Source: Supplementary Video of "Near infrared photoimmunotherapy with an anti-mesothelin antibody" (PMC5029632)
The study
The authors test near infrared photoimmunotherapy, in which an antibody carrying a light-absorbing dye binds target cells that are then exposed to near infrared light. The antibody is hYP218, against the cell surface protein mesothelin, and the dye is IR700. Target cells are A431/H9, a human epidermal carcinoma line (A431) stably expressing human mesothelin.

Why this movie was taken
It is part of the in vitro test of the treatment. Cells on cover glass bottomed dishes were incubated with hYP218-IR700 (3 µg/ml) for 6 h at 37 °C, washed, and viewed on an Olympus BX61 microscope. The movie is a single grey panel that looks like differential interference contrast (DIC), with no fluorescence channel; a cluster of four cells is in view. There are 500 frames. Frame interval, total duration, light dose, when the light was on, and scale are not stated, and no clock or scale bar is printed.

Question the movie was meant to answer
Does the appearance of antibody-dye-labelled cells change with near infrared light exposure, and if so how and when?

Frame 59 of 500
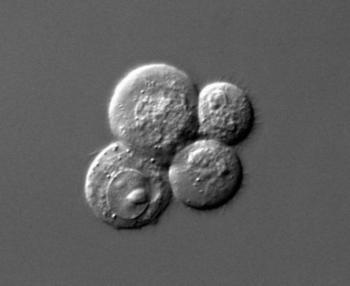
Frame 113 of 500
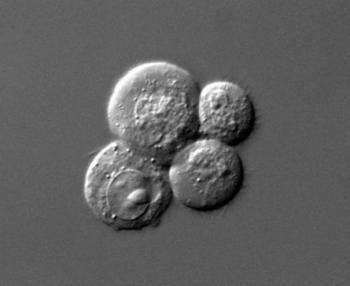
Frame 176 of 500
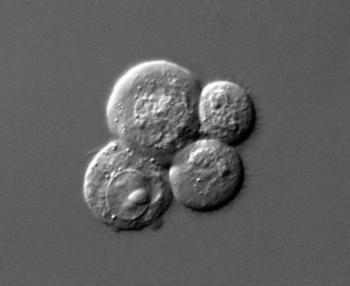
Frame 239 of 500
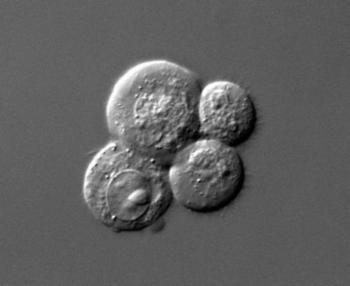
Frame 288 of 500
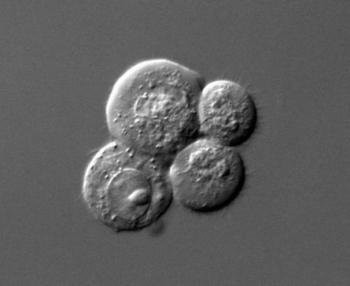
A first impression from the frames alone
A single bleb grows throughout the movie without retracting, even while whole-cell swelling nearly stalls. Frames: a knob just detectable near frame 59 is clear by 113, keeps advancing around 239 when the main cell margins barely move, and ends as a smooth granule-free lobe about two fifths of the cell's width. No sampled frame shows retraction or contraction. Established: ordinary blebs expand, rebuild a contractile actin cortex and retract. Inference: the cortex is not being rebuilt under this membrane, or steady fluid inflow outpaces it. Growth during the swelling pause suggests a local weakness rather than rising pressure alone. Without a frame interval, the lifetime cannot be called abnormal.

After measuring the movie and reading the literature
Light-treated cell's bubble grows without shrinking back
In one movie of four light-treated cancer cells, two cells grow clear surface bubbles that show no sustained shrinking before the movie ends, which fits what is already published for cells dying from this treatment.

No unlit control, light timing, frame interval or actin label exists, so the cause and the state of the cortex cannot be tested in this movie.

What is seen is one movie of four cells. Two of the four grow a clear lobe by the end; the other two swell without an evident bleb on the margins scanned. The lower bleb advances 22-26 px in 12 of 12 measurement settings. Its largest fallback is 0.5 px in eight settings and 1.3 px in the noisiest four. Reversed frames spliced in as a test show that about 40 frames of retraction would be detected, but 10-20 early frames could be missed. The second lobe, on the largest cell, advances 16-17 px after frame 251. Five of six settings show no fallback above 0.2 px; the sixth reads 6.5 px as the image blurs.

The swelling pause is also real. During frames 176-250 the bleb sector gains 2.8-3.5 px in three of three directions, while seven of seven other directions on that cell change by less than 1 px.

Four things limit the first reading. The bleb is not single. At frame 59 it is visible by eye but hardly exceeds ordinary margin swelling; separation is plain only by 150-200. Focus changes at about 255 and 281-325 spoil size readings until 350. And the bleb speeds up about threefold when swelling resumes, so it is not independent of swelling.

The pause does not reveal a local weakness. Filling the bleb then takes at most 1% of a cell volume, or 0.15 px of cell radius, too little for the margins to show. Steady pressure behind detached membrane would do. Missing cortex and overwhelmed cortex remain equally possible, and without a clock the lifetime cannot be called abnormal.

The paper reports swelling, blebs and rupture in its text and video legend. Figure 1C, apparently the same cluster, shows at least five large blebs at 15 min. It does not plot growth or mention retraction. Figures 2 and 3 are in vivo and were not opened.

The nearest paper, PMC5732807, already describes swelling, then blebs at the free margin that expand, fuse into a single large bleb and rupture after this kind of treatment in two other cell lines, and proposes local weakness. PMC5354669 ties the swelling to water influx. What remains is a frame-by-frame measurement of one bleb in another cell line. I judge this known oncotic blebbing, about 85% likely as a class. A timed actin movie with an unlit labelled control would settle the cortex question.

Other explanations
1. Ordinary actomyosin bleb caught while expanding: about 8%. For: frame interval unknown; a retraction of 10-20 frames before about 350 would be missed. Against: growth over most of the movie, second lobe alike, and larger blebs in Figure 1C. Ordinary retraction takes 1-2 min, but no lower limit on movie length is known. 
2. Refocusing as the whole cause: under 3%. For: focus changes at 255, 281-325 and by 350. Against: 2.8-3.5 px gain at frames 176-250 and 6.7-8.5 px/100 frames after 350, outside the focus steps. It does contaminate 255-350. 
3. Whole-cell swelling or drift carrying the margin: rejected for the late bleb (22-26 px against 2.5-6.8 px for three other margins of that cell); not separable before about frame 113. 
4. Phototoxicity or mounting stress without the dye reaction: about 5%, untestable without an unlit movie; Figure 1D shows roughly 20% death without dye or light.

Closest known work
Nearest: PMC5732807 (opened). Same: same class of treatment with IR700; swelling, then blebs that enlarge, fuse (in MDA-MB468 into a single large bleb) and rupture, mean 447 s at the 48 s exposure; blebs near the glass at the free margin; local weakness or tension proposed. Differs: 3T3/Her and MDA-MB468 cells, HER2 and HER1 antibodies, phase imaging; retraction and a pause are not stated in the passages read. Left as new here: only the frame-by-frame lack of sustained retraction and the timing against a swelling pause, in 1 bleb, in A431/H9 cells. 
PMC5354669 (opened): water influx, dextran block, distinct blebs within 3 min; different cells and antibody. 
PMC3513597 (opened): review of oncotic blebbing by detachment and pressure; ATP depletion and TRPM4. 
PMC4632591 (opened): ordinary blebs retract over 1-2 min by a new cortex; the contrast case.

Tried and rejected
Drift, duplicate and spliced frames: not the cause. Circle fit at frame 176 (R 16.8, larger than 12.7 at 239): arc too short, discarded; fit also reads 14.4 at 276 and 13.8 at 300, a fall within the blur, although the tip line still advances. Growth at frames 255-350: discarded for focus. Upper-right edge before frame 250: jumps between features. Faint stamp in Figure 1C: illegible. Area mask lies a few pixels outside the cells, so only relative area is used. Eight literature searches found no title or opening that names non-retracting blebs under this treatment; absence is not proof. Cluster count of searches: seven result calls listed.

